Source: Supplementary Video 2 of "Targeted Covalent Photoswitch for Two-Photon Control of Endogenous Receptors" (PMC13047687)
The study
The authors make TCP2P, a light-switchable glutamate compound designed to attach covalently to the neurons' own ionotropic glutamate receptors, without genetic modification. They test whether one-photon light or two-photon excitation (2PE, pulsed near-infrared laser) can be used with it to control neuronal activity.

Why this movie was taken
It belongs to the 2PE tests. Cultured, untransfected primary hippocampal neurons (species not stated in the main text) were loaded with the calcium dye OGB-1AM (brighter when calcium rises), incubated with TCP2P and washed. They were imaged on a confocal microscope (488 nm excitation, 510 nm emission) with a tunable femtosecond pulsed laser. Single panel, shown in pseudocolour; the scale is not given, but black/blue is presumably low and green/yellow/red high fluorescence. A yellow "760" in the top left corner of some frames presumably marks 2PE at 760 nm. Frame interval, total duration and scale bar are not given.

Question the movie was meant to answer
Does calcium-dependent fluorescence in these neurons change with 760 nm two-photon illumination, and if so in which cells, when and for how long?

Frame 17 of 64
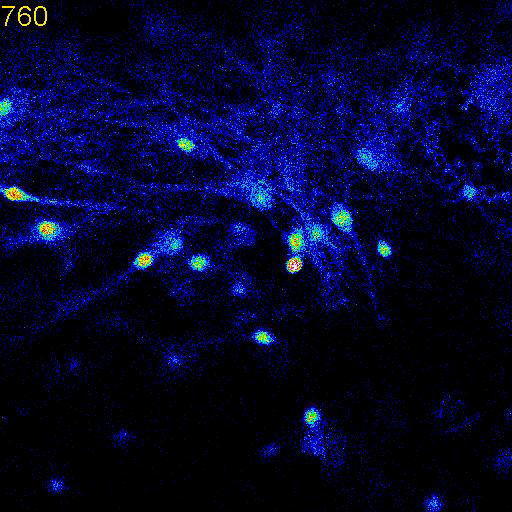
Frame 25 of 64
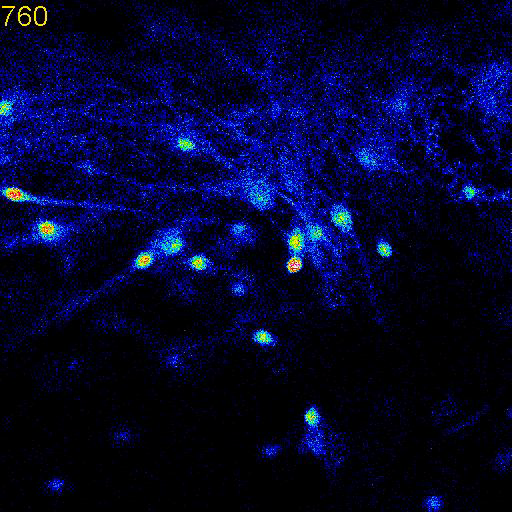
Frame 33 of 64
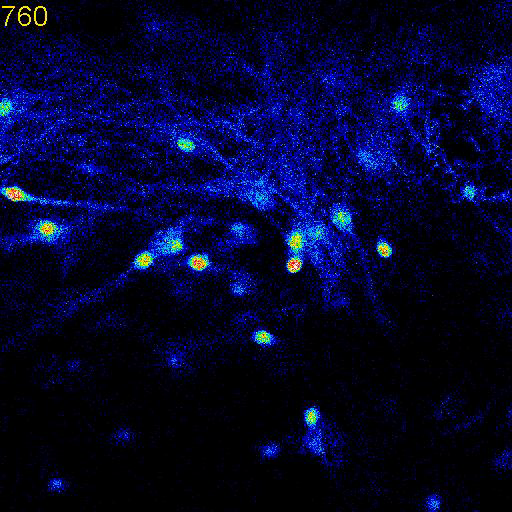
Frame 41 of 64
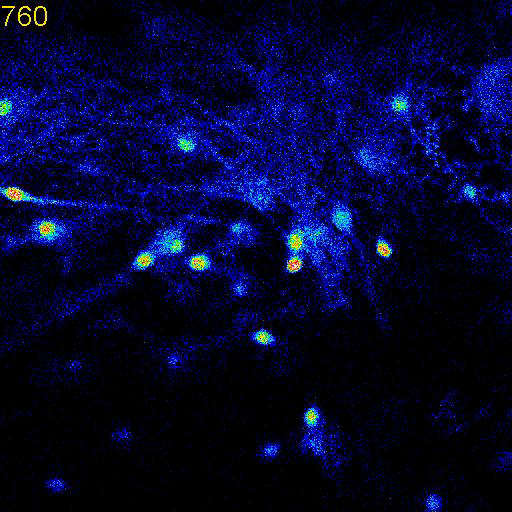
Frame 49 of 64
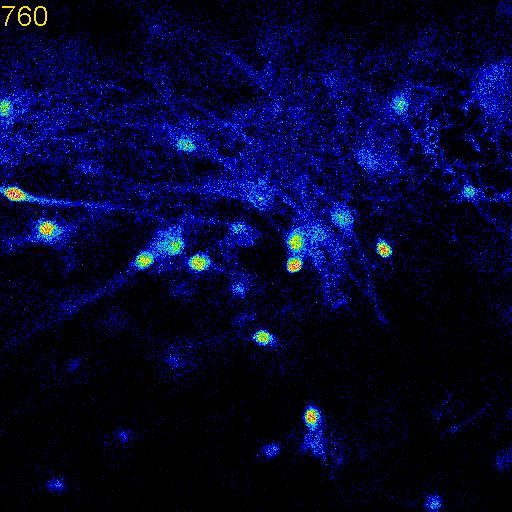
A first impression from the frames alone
Recruitment is staggered cell by cell over about 40 frames under an unchanged 760 mark, with both abrupt and ramping onsets. Seen: onsets at about frames 16 (pair), 18 (dim soma to its left), 19-23 (beside left-hand bright neuron), 26 (isolated right soma), 28 (faint upper-right soma), 29 steep (compact left soma) and 34 (low-lying soma, rising to about frame 56). Direct dye excitation or one synchronous burst should give shared onsets. Inference: photoproduct accumulating to a cell-specific threshold, or slow relay from a few driven cells. The early cells lie mostly nearer the pair, but the order is not a clean wave.

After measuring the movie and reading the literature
Neurons respond to light one after another
Under steady infrared laser light, 12 of 24 measured cell spots bearing a light-switchable glutamate compound brightened, some within three frames and others only 10-25 frames later, while 5 faded, in no clear spatial order.

The tests that would settle the cause, namely blockers, repeat stimulation, a laser log and a TCP2P-free movie, are not available. What follows establishes timing only.

The movie asks whether infrared two-photon light raises calcium in neurons whose own glutamate receptors carry TCP2P. Of 24 measured somata or bright spots, 12 brighten, 5 fade and 7 stay level. The brightening is staggered. The 760 mark appears at frame 15 and stays. The lower cell of the central pair jumps in one frame; three neighbours follow by about frame 18; the upper-right soma starts near 26, the low-lying soma near 30 and one small riser near 40. The upper cell of the pair, listed by the first reader as a responder, is flat.

Could all cells have started together and merely risen at different speeds? A shared straight ramp is rejected in 9 of 12 risers. A shared curved rise fits worse than a separate onset in 7 of 12, but equally well or better for the isolated right and compact left somata. So a real dead time exists in some cells, not all. Drift, saturation and repeated frames are excluded; different read-outs shift slow cells by several frames but keep the split.

The companion 380 nm movie shows ten responders with onsets spread over about 40 frames. The stagger is therefore not peculiar to the pulsed laser.

Mechanism is open. At 760 nm onset does not follow distance, position, brightness or rise duration. That argues against a simple wave, and also fails to support the first reader's accumulation-to-threshold idea. At 380 nm a small, post hoc distance trend keeps relay alive. I favour cell-specific response to direct receptor drive, at about even odds.

The paper cites this movie for a rise within about 10 s and says most responses were synchronous with light. Fig. 4a agrees with that, using short windows unlike this movie's single epoch. Fig. 3a plots unequal 380 nm onsets without comment. I found no frame interval, so the stagger may last seconds or minutes.

The nearest opened work, PMC12839610, shows that hippocampal cultures answer bathed glutamate agonists non-simultaneously, GABAergic cells first, and that blocking GABA-A receptors removes the delay. What remains here is a modest new instance with light-driven tethered agonist, in two fields, and a caveat to 'synchronous'. Repeating the light on one field with and without GABA-A block, then tetrodotoxin, is the next test.

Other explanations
1. Slow network relay, or glutamate or potassium from a few driven cells: about 30%. For: 380 nm half-rise correlates with distance from the first cell (rho 0.76, p 0.011; without that cell rho 0.67, p 0.050, n 9), post hoc and open to uneven lighting; 4 of 5 late 760 nm cells have a real dead time. Against: no distance order at 760 nm. Untested: needs TTX or blockers.
2. Interneurons lead and inhibit the rest: a version of the best explanation, counted in its 50%. In PMC12839610 about 14% of cells lead, are GABAergic, and bicuculline removes the others' delay. Here 4 of 12 risers lead, cell type unknown.
3. Sequential laser targeting or focal differences: about 8%. No scan region is stated in the passages read; the mark is continuous.
4. Spontaneous activity or light damage: about 11%. Against: no such rises in the 14 baseline frames (short); TCP2P-free cells at 760 nm average about 0.94 F/F0 (Fig. 4b). For: rises are mostly sustained, no recovery is shown, 5 cells fade.
5. Display, drift or bleaching as cause of the rises: about 1%. Bleaching may explain faders, but 7 of 24 hold level.

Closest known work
Nearest: PMC12839610 (opened). Hippocampal cultures respond non-simultaneously to domoate and glutamate; a GABAergic minority leads, the rest are delayed and not synchronous, and bicuculline removes the delay. Same: staggered recruitment by sustained glutamate-receptor drive. Differs: bath agonist, identified cell types. Left as new: only that light-driven tethered agonist gives a similar stagger, in one 760 nm and one 380 nm field, mechanism unknown.
PMC6385291 (opened at passages): MAG2P_F-slow two-photon calcium responses; staggered network onset not seen in passages read.
PMC4961765 (opened by keyword): only a reference-list match.
PMC8705177 (search abstract only): fast sustained domoate response in GABAergic neurons.

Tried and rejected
Distance, vertical position, horizontal position, baseline brightness and rise duration as predictors of onset at 760 nm: none significant. Shared straight ramp from light-on: rejected in 9 of 12; shared curved rise: worse in 7 of 12, equal or better in others. My earlier statement that late cells mostly rise slowly was not supported by a check and is withdrawn. Drift, duplicates, averaging, saturation: rejected. Three-SD detection alone: favours quiet cells. Half-rise values for non-risers in a check are meaningless and ignored. In a check two ten-percent times precede the light and are noise or slow baseline rise.

